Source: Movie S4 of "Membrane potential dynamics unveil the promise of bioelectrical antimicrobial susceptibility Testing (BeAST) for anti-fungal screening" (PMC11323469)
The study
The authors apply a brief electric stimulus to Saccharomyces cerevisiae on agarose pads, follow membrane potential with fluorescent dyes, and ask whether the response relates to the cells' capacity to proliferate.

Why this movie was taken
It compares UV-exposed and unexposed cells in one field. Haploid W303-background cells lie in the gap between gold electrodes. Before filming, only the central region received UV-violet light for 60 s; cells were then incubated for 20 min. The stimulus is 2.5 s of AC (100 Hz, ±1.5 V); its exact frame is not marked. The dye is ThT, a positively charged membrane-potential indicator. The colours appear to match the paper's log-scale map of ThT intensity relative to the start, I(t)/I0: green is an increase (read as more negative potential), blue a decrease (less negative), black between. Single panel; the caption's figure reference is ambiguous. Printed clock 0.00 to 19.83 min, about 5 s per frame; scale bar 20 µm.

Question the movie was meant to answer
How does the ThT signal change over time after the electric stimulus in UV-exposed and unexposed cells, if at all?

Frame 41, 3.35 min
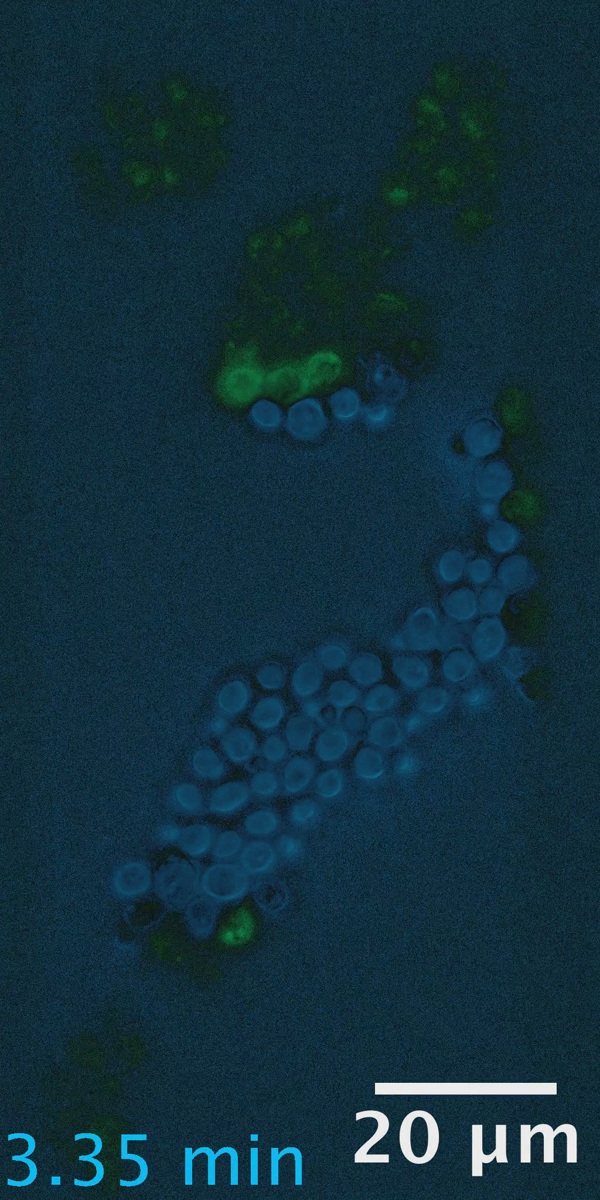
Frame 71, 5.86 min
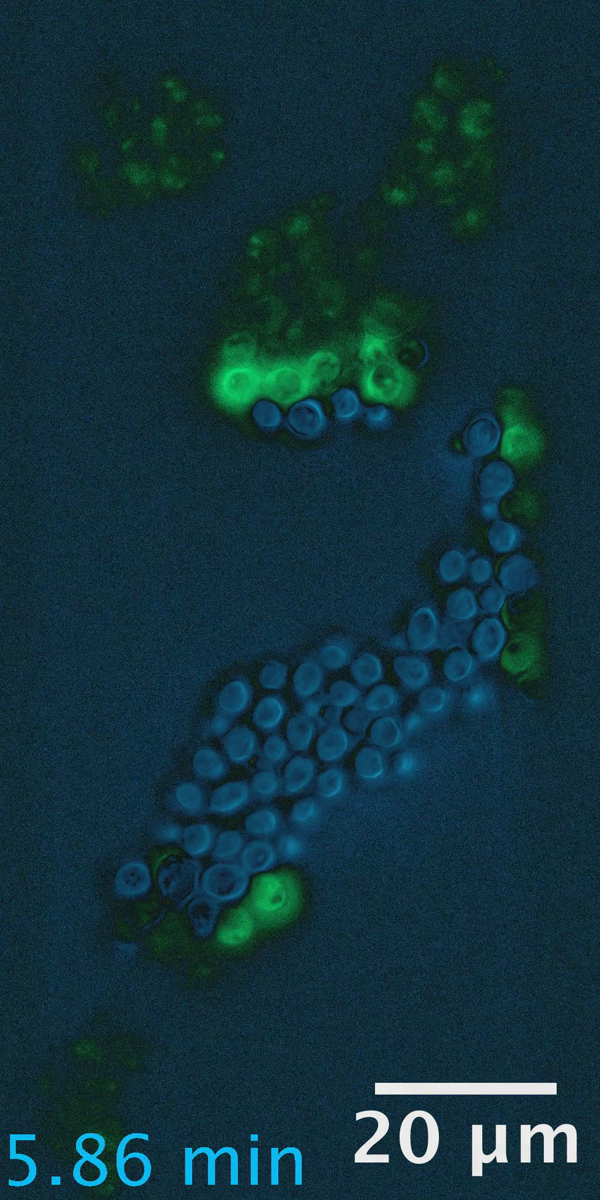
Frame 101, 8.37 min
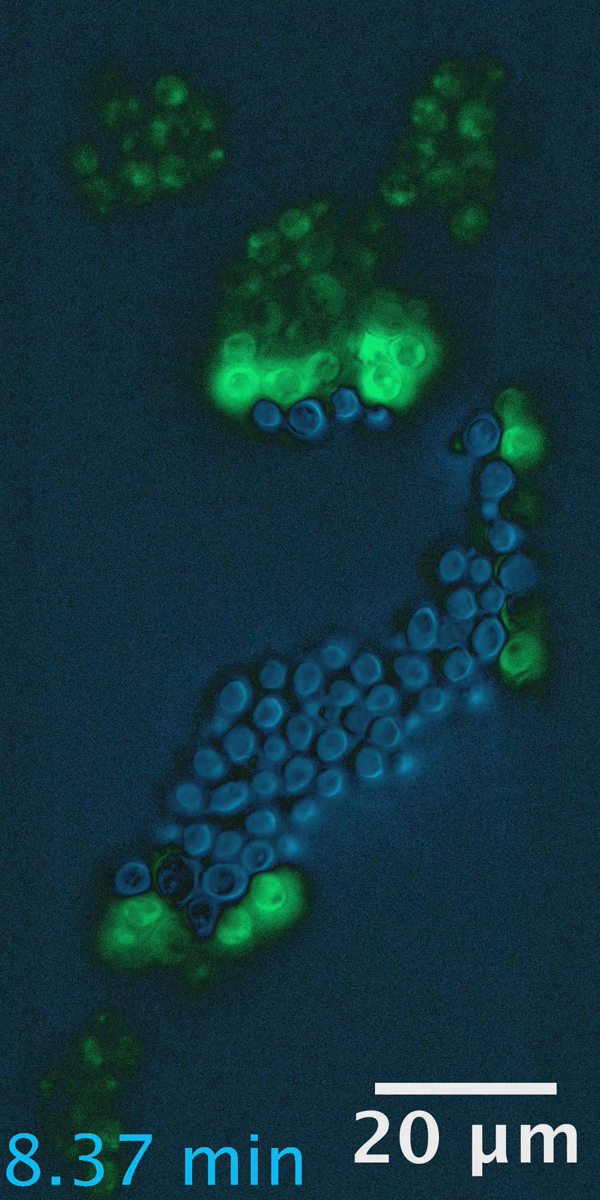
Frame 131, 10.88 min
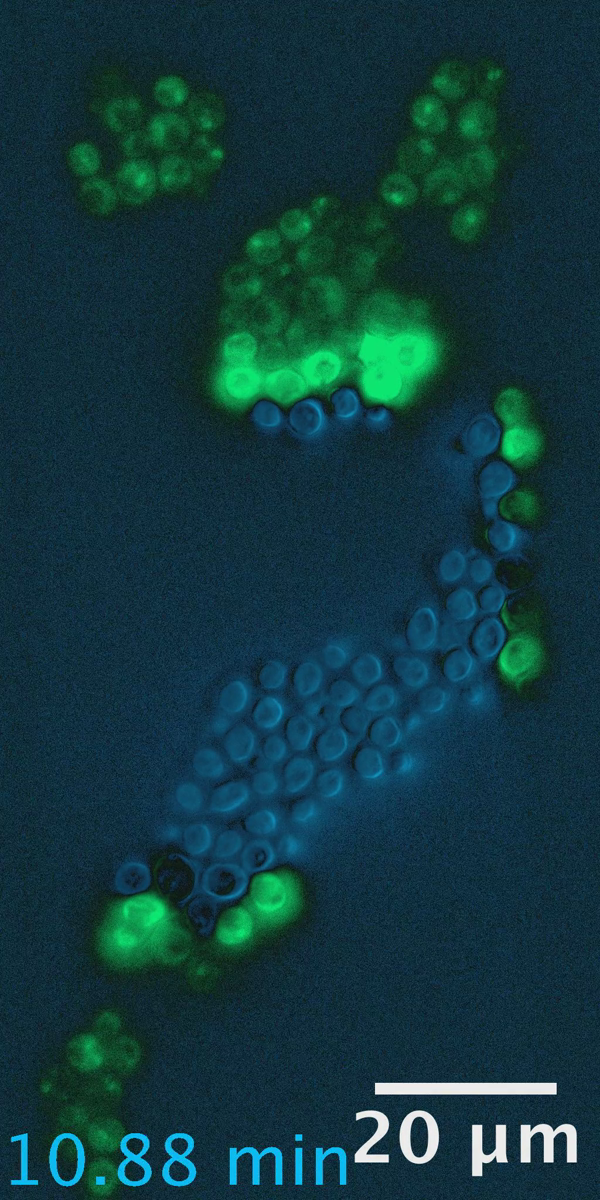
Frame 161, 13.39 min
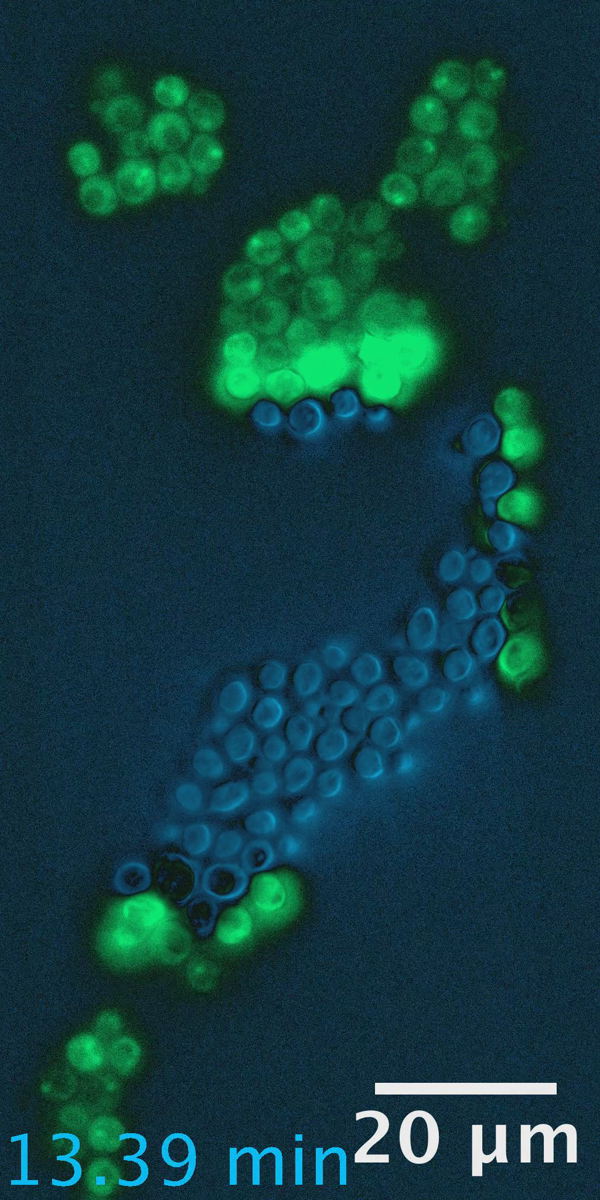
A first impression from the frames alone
ThT response is non-monotonic with distance: fall, steepest rise at the edge, slower rise farther out. Seen: for roughly the first 10 min the largest gains lie in cells touching the falling central cells, while more distant groups gain gently. Inference: if exposure falls off from the centre, a low dose gives a larger ThT gain than none, instead of an intermediate response. Possible causes are low-dose hyperpolarisation, a photo-oxidised membrane admitting dye, mitochondrial depolarisation releasing dye into the cytosol, or blocked dye export. A two-group comparison that pools border and distant cells would hide this third state.

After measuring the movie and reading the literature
Edge-of-light yeast gain dye signal soonest
In one film, most yeast at the rim of a violet-lit patch gained voltage-dye signal sooner than unlit cells farther away, and about half of them switched abruptly after a delay, which looks more like damaged cells filling with dye than like a stronger healthy response, though this was not tested.

What cannot be tested comes first: there is one irradiated field, with no dose map, raw intensity, death dye, second voltage dye or no-shock version. The cause is therefore open.

The observation itself holds. After merging duplicate seeds, 15 of 17 cells beside the falling, light-exposed group reach a moderate ThT gain before the median distant cell, and 8 of 17 before the earliest of 32 distant cells. Two are not early, and three never reach a high level, all in the right strip. The excess lies within one or two cells of the falling group and has no trend beyond 10 um. It is absent at frame 28, clear by frame 71, and gone by the end as distant cells catch up and the display saturates. Being on a colony rim does not explain it: distant rim cells are no earlier than interior ones.

The kind of response is mixed. Eight of 17 border cells sit below their pre-shock level at about 2.5 min and then rise steeply; none of 32 distant cells does so. The other nine simply rise, often faster. In three cells the eye sees a blue cell turn bright with a darker compartment left inside.

I favour, without proof, damaged cells filling with dye. The paper says fully exposed cells are bright and diffuse with dyes of either charge (Fig S6). Permeabilisation raises ThT fluorescence in yeast, and light-damaged yeast can suddenly admit an excluded probe after a delay. A soft edge of the light field is the simplest source of partial damage, but contact with dying neighbours would give the same map.

Several results count against this. Without a shock, exposed cells in the paper decline and none fills strongly (Fig S2), so damage alone is not enough. Half the border cells show no delay. The early fall does not predict when a cell rises, and for most cells that fall may be haze lost from neighbours. Real hyperpolarisation is not excluded.

The paper displays the rim (Fig 3C) and plots early, plateauing 'UV-exposed' traces (Fig S7). It ascribes a few rising cells near an electrode to unexposed intruders, which may suit the weak right strip but not the fast top and bottom cells. The earlier-than-unexposed rise goes unmentioned. The three other movies contain no irradiated edge, so repetition is untested. What remains is a caution: ThT gain may not fall steadily with damage.

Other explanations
1. True, stronger hyperpolarisation at low dose (about 20%). For: needs the shock (Fig S2), and 9 of 17 border cells rise without delay. Against: 8 of 17 first sit below baseline, then switch, with plateaus; the accepted unexposed traces are convex (Fig S3). Needs DiBAC; not excluded.
2. Signal or dye from dying neighbours (about 15%). For: contact-range spacing. Against: 3-7 min delays in many cells. Contact and dose cannot be separated in this field.
3. Unexposed cells that entered the region (authors' account of a few cells near an electrode). May hold for the right strip, where the gain is weakest; does not explain faster-than-unexposed rises at top and bottom. About 5% as full explanation.
4. Optics or ratio (about 5%). Glow widens the ring; haze loss lowers border ratios (agarose 1-3 um away drops about 11 at the shock), opposite to the gain. At frames 18-22, 6 of 20 border seeds fell more than both nearby agarose (about -7) and the falling group (-9.4): 15, 5, 30, 13, 10, 32, some sharing a cell; for the others the fall may be haze. Low starting intensity could inflate border ratios and cannot be checked.
5. ThT photo-enhancement by blue/violet light (low): seen in stained brain sections at 488 nm excitation (PMC11496653); should be strongest at the centre.
6. Electrode: top and bottom groups are mid-gap.
7. Colony rim: tested, not supported.

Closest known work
Nearest: PMC6230929 (opened in part): S. cerevisiae under photo-oxidation equivalent to about 415 nm; a membrane-impermeant probe is kept out, then suddenly fills the cell after minutes, and one labelled cell fills except for the vacuole. Same: organism, similar wavelength, delayed sudden filling. Left as new here: it happens more than 20 min after light, at the rim of a field, after a shock, in ThT read as voltage; and it is the same event only by inference.
PMC12157429 (opened in part): sublethal peroxide gives yeast an 'Intermediate' state with more SYTO 9 uptake but little PI. Same idea of a high-uptake middle state; no light, space or time course.
PMC10532974 (opened in part): in yeast including W303-1A, CCCP or chitosan permeabilisation raises ThT fluorescence. Same dye; no light or shock.
PMC6511025 (opened in part): bacterial version, bimodal response; no edge state in passages read.
PMC11496653 (opened in part): ThT photo-enhancement in brain sections.
PMC11323469 (source, opened): shows the rim, different reading.
PMC11928028 (abstract only): light-stress hyperpolarisation in E. coli biofilms.

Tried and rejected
Long-range gradient: none beyond 10 um. Colony-rim effect: rim no earlier than interior among distant cells. Dose order from early fall: does not predict onset (rho 0.03). Early fall as proof of exposure: rejected for most cells because nearby agarose falls too. My first claim that border cells in general switch late: narrowed to 8 of 17. Drift and repeated frames: absent. Exact placement of the rectangle: colonies shift between panels. Absolute fold change: not recoverable, colours saturate.

